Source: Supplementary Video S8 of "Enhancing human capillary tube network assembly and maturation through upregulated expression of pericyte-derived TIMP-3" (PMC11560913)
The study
The authors grow human umbilical vein endothelial cells (ECs), alone or with human brain vascular pericytes, in serum-free 3D collagen I gels with defined growth factors. The pericytes carry GFP and a doxycycline-inducible transgene for TIMP-3, a metalloproteinase inhibitor. The authors test what inducing it does to EC tube networks.

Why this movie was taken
It is the co-culture with doxycycline, a second representative field, to compare with co-cultures without doxycycline and with EC-only cultures. Single brightfield panel, 10x objective; no fluorescence is shown, so ECs and pericytes are not distinguished by colour. Filmed from 72 to 120 h of culture, one image every 15 min. The printed clock starts at 0 and seems to restart after 24 h, so the late 21:15 label probably means about 45 h. Scale bar 100 µm.

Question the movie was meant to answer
What do the shape, width, length and branching of the tube network look like over this period, and do they change?

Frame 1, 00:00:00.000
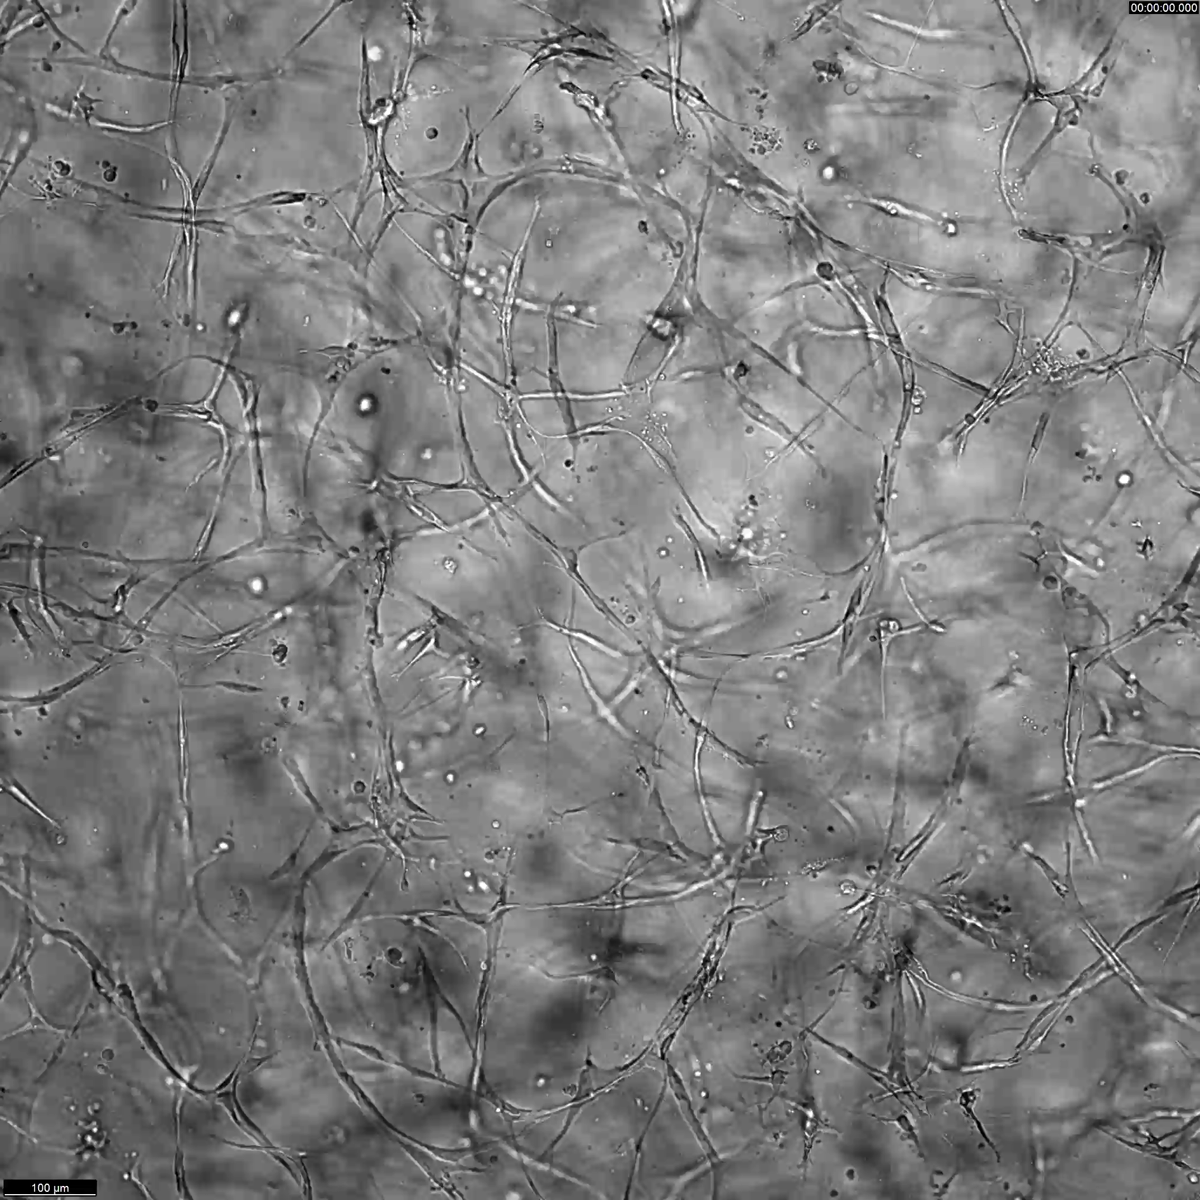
Endothelial cells (ECs) in this collagen I gel have, by 72 h, already assembled into a branched network of long, narrow cords or tubes, roughly 10-20 µm across, that run for hundreds of micrometres and meet at junctions. Paired edges flanking a paler core along several segments suggest lumens, though brightfield cannot prove that they are open. Fine processes fan out from some ends and nodes, probably sprouting tips or pericyte extensions probing the matrix, and many segments fade as they leave the focal plane. Granular clusters and rounded bodies between the tubes are probably dead cells and debris.

From other work, ECs form lumens by fusing vacuoles and by using membrane-type metalloproteinases to cut tunnels through collagen. Pericytes are recruited to those tunnels, crawl along the abluminal surface and help ECs lay down basement membrane; such tubes stay narrower and longer than EC-only tubes. TIMP-3 blocks metalloproteinases and can bind matrix, so inducing it in pericytes could restrain tunnel widening, limit regression, or alter branching.

Some slender, spindle-shaped cells lying against tubes could be pericytes, but unlabelled they cannot be told from ECs. This frame is a baseline: whether the network widens, extends, prunes or holds must come from later frames, and any effect of TIMP-3 from the comparison cultures.

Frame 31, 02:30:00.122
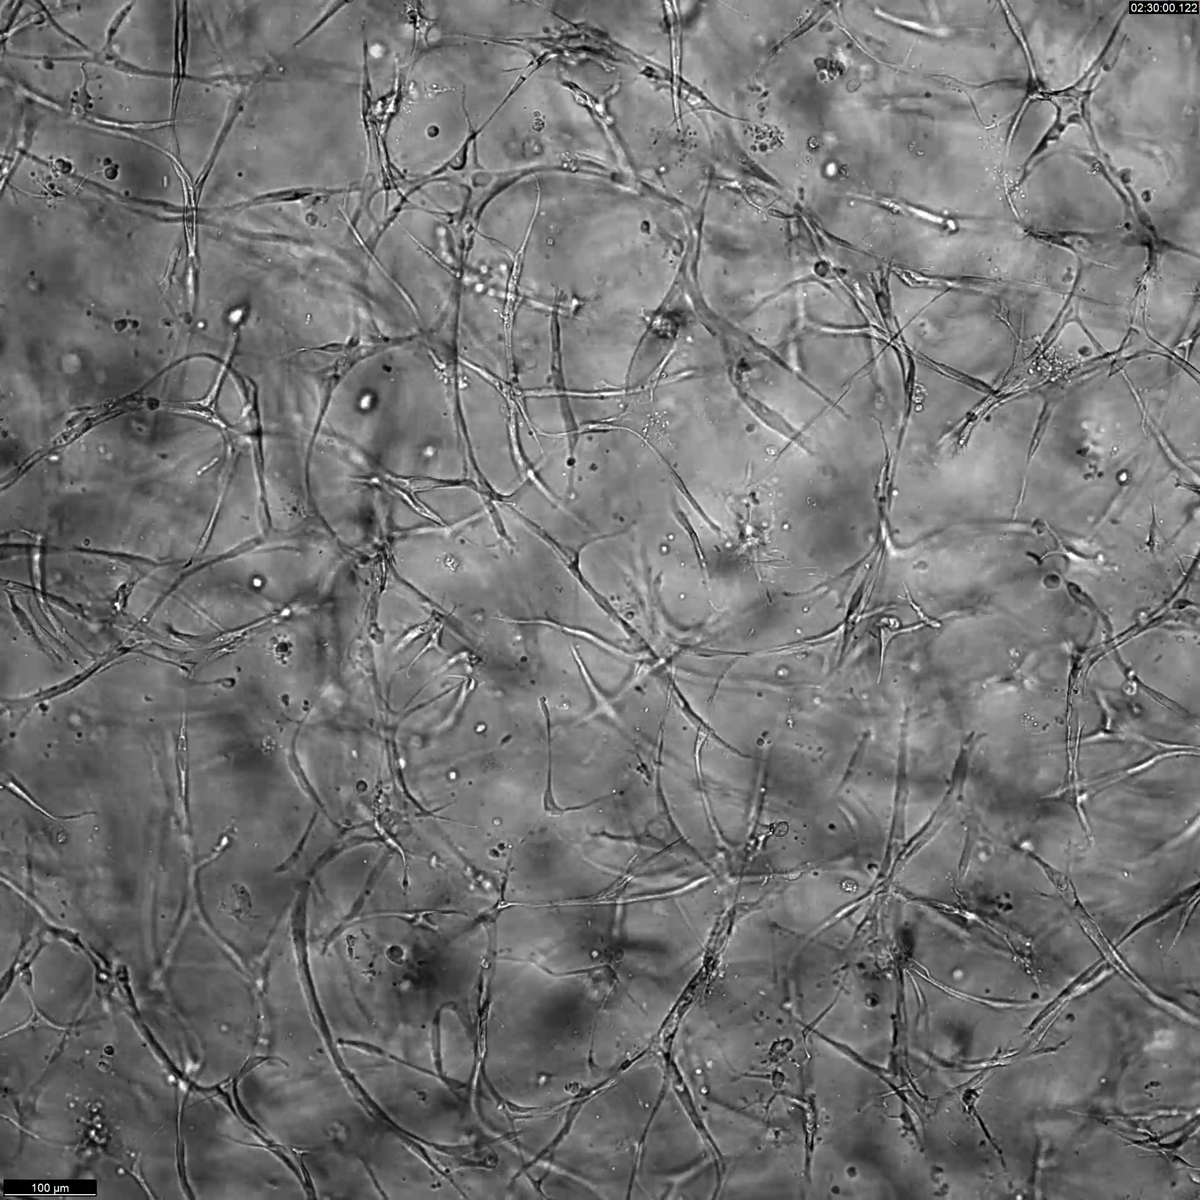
The network is keeping its main architecture while the cells remodel it locally. Over 2.5 h the long arcs and most major junctions stay in place, and the tubes show no consistent widening, so any lumen expansion is too small to see here. The most active parts are thin ends and nodes. Beside the central junction, a free branch end closes a gap of roughly 25-30 µm and joins the junction within the first hour, and below it a slender, L-shaped process becomes distinct. At the upper-right node, the cells rearrange around a small opening, and a more continuous cord now runs from there to the next junction.

These changes fit actin-driven protrusion and cell migration through collagen or along existing tubes, with ECs or pericytes as possible actors. Some segments appear or fade as focus shifts, so not every apparent new link is growth. Stable trunks with mobile tips would be compatible with TIMP-3 limiting tunnel widening without stopping motility, but this field alone cannot test that.

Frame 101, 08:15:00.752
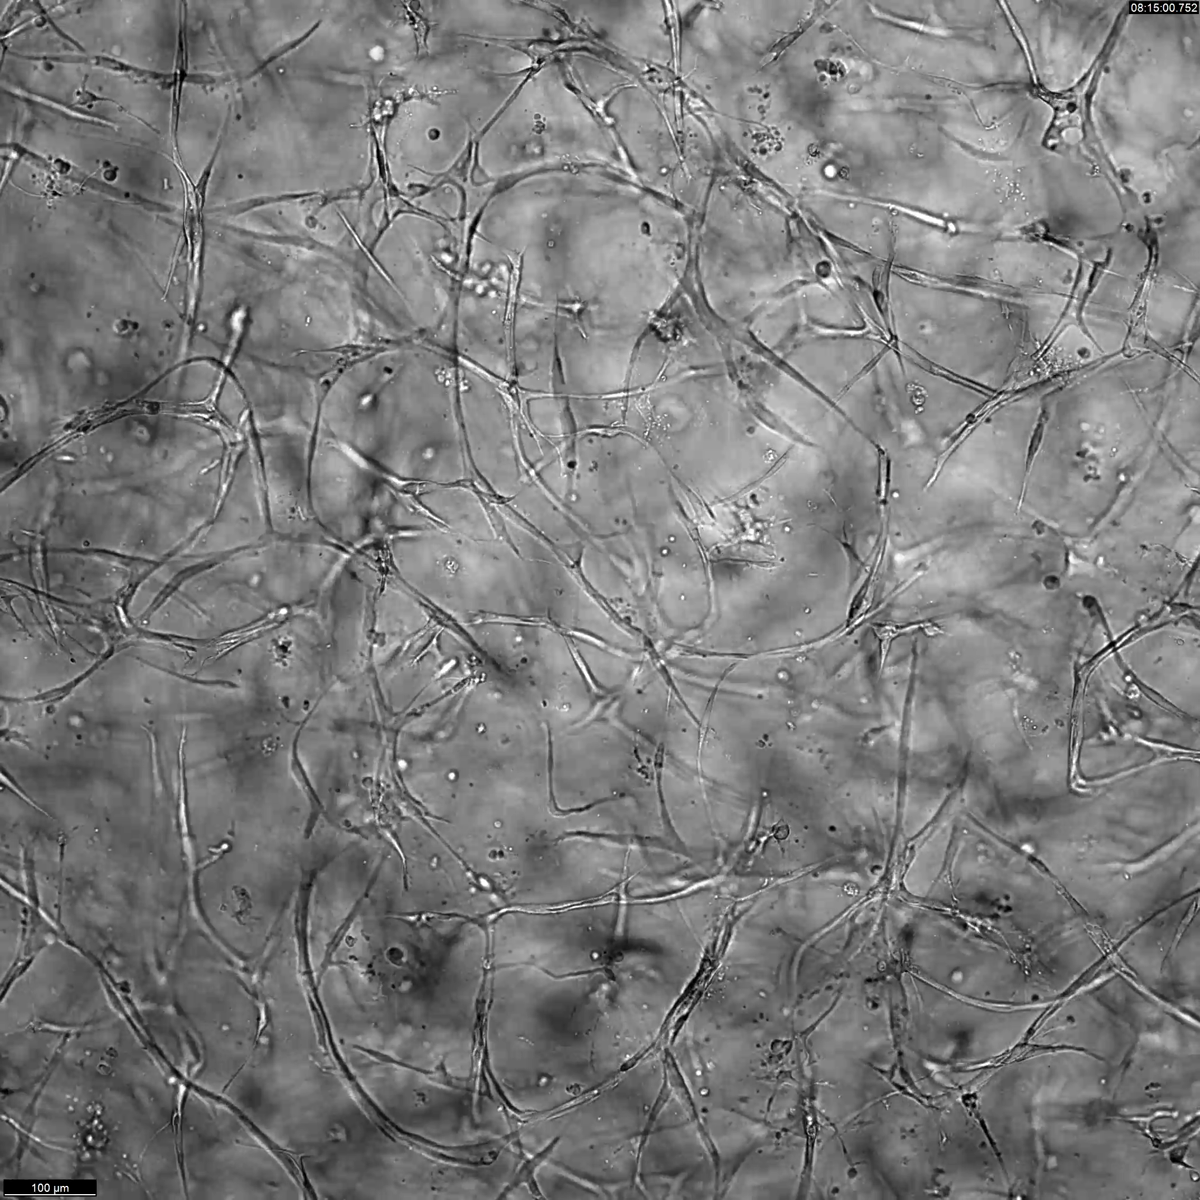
The network is now rewiring as well as probing: cells give up some links and make others, while overall tube calibre hardly changes. The clearest case is the long vertical trunk right of centre. Its upper stretch is lost from view, and the neighbouring diagonal branch has lengthened by about 50 µm to meet what remains. Lower down, the trunk's side branch fades and the trunk runs as a smoother arc toward the central junction. A sprout below it reaches roughly 60 µm farther up into the gel. At the right edge, a short tail beyond an existing crossing withdraws, leaving a sharp corner.

Tip extension, cell migration and tension along the cords could together produce this exchange, straightening connected segments while unsupported ones retract. Loss of focus could explain some disappearances. At the upper-right node, the left of the two cords running down from it parts by about 05:00, and the cells close in around the opening until it is a round, clear space about 20 µm wide, with smaller clear bodies beside it that may be vacuoles. Continued invasion suggests that any induced TIMP-3 does not abolish motility here, though sprouts may be reusing existing tunnels.

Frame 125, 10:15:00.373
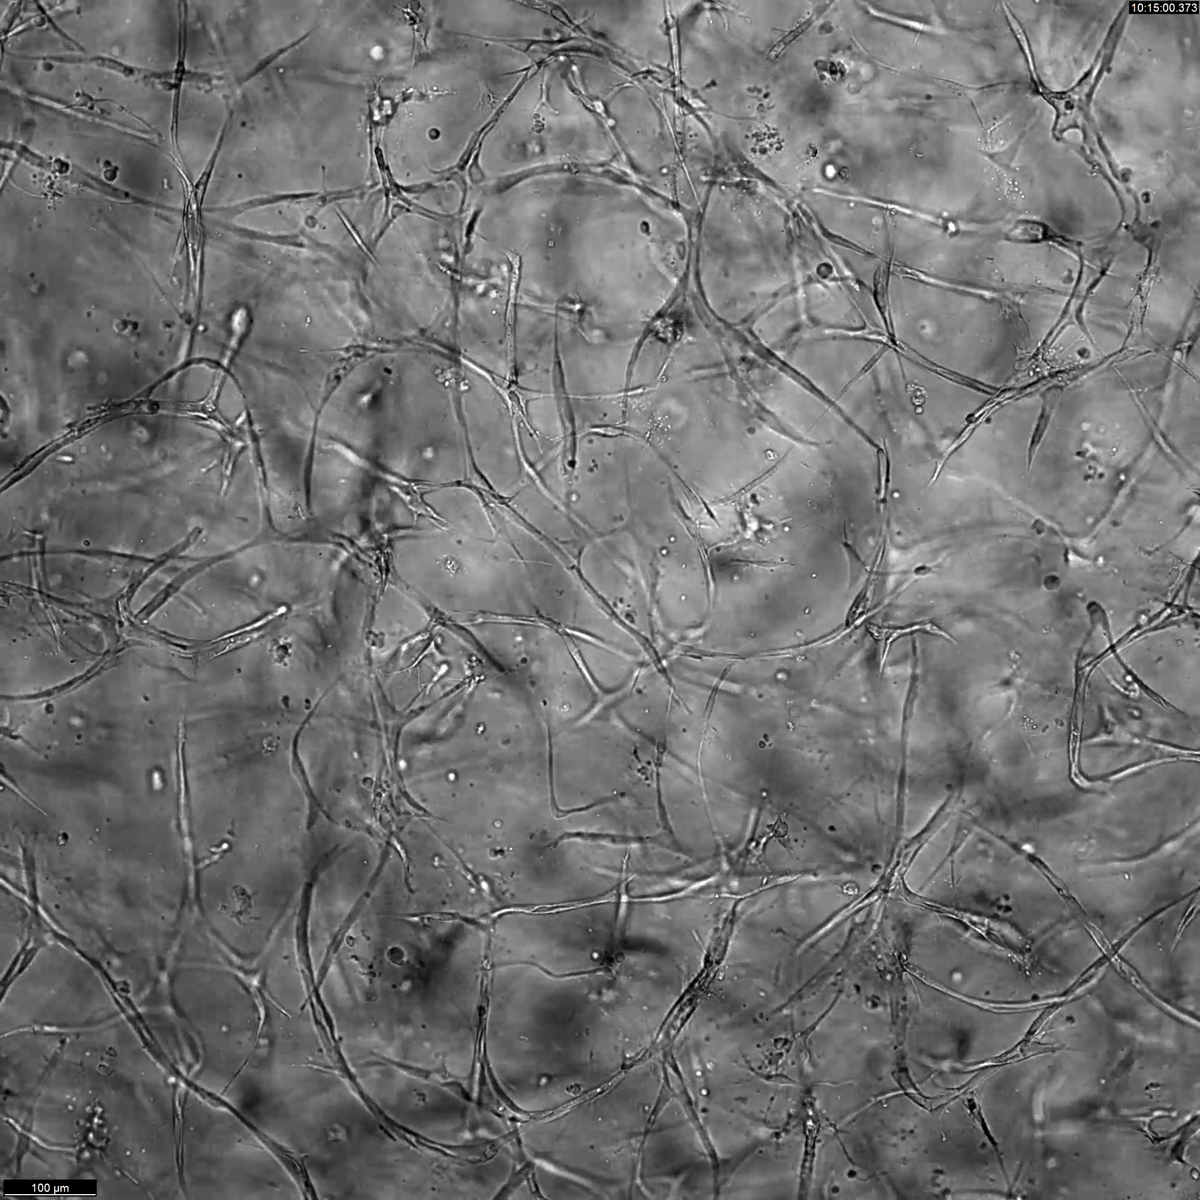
The cells are still trading links without a general change in tube calibre, and retraction is now more evident than extension. In the left part of the network, an arc that joined two junctions has apparently parted, leaving two free ends about 45 µm apart. On the right, the cord running down from the upper-right node becomes beaded and discontinuous, while a neighbouring branch end swells into a blunt, rounded body, slims down and swells again, as if the cell there were repeatedly contracting or blebbing. Below the diagonal tube nearby, a slender process shortens by about 40 µm within the first hour, then holds.

Detachment followed by actomyosin contraction would explain free ends drawing back and thickening; local cell death could explain the beading, though focus drift may contribute. At the upper-right node, the smaller clear bodies disappear, while the round clear space persists and flattens into an arch. The diagonal-to-vertical connection persists, as do most long arcs. This loss of selected links does not reveal whether TIMP-3 limits regression.

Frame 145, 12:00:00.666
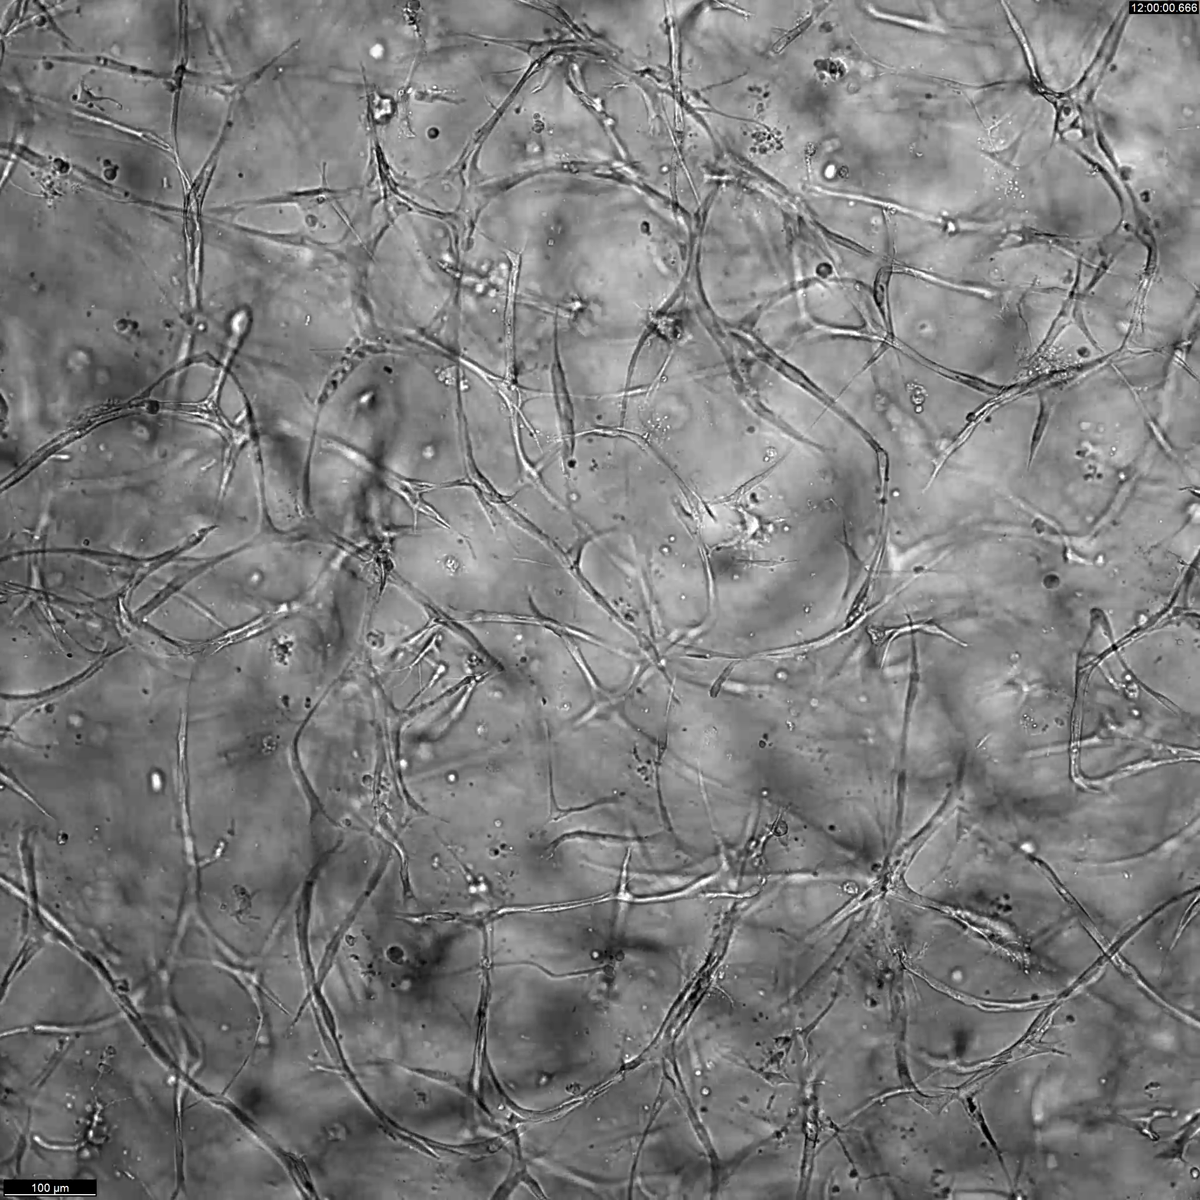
Cells that had withdrawn are reaching out again, so part of the earlier retraction was reversible. On the right, the blunt, swollen branch end holds for about half an hour. It then shrinks and draws out into a slender process pointing toward the neighbouring tube end, though contact is not clear. Beside it, a neighbouring prong spreads a thin sheet toward the tube below the upper-right node. The upper half of the beaded cord there becomes smoother, while its lower half stays grainy. On the left, the lower end of the parted arc sharpens and advances, narrowing the gap to about 30 µm, and a vertical cord regains a thin link to the looped tubes above it.

A rounded end that elongates again suggests a living cell releasing contraction and protruding anew, rather than dying. Cells probably re-enter existing collagen tunnels; in other work, ECs move through such tunnels without MT1-MMP [PMC9441561], so this remains compatible with active TIMP-3. Elsewhere, a thin cord near the central junction parts and draws back to a club-shaped spur about 40 µm long. Most trunks keep their calibre, but the diagonal tube, a single strand about 7 µm wide at 08:15, now measures about 13 µm and shows paired edges.

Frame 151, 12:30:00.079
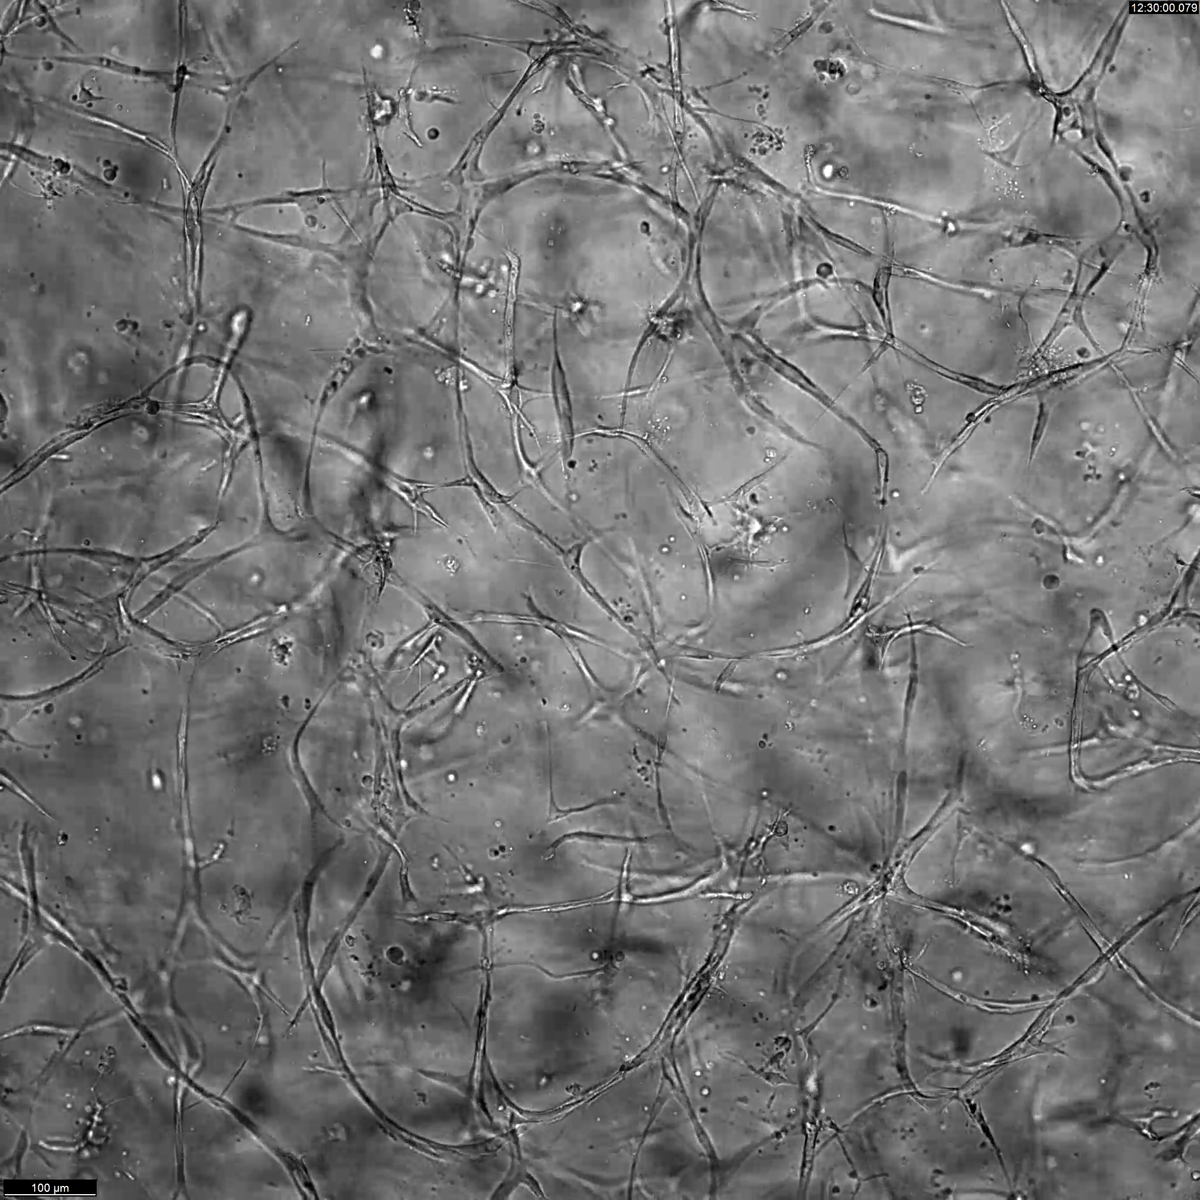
The cells are closing gaps by short tip advances, so this half hour favours reconnection. In the left part of the network, a descending branch and the free end of the arc below it were still separated by about 30 µm. They now run together as one slender strand. On the right, the cell sheet spreading from the neighbouring prong now spans to the tube below the upper-right node, while the end that had drawn out at 12:00 keeps changing shape without a clear contact. Brightfield cannot show whether either link carries a lumen or has only touched in projection.

Closing such a gap within 30 min fits protrusion and cell spreading along aligned collagen or an old tunnel, probably followed by junction formation between ECs, though a pericyte could also span it. Long trunks and their calibre hold steady, so links turn over much faster than the tubes widen.

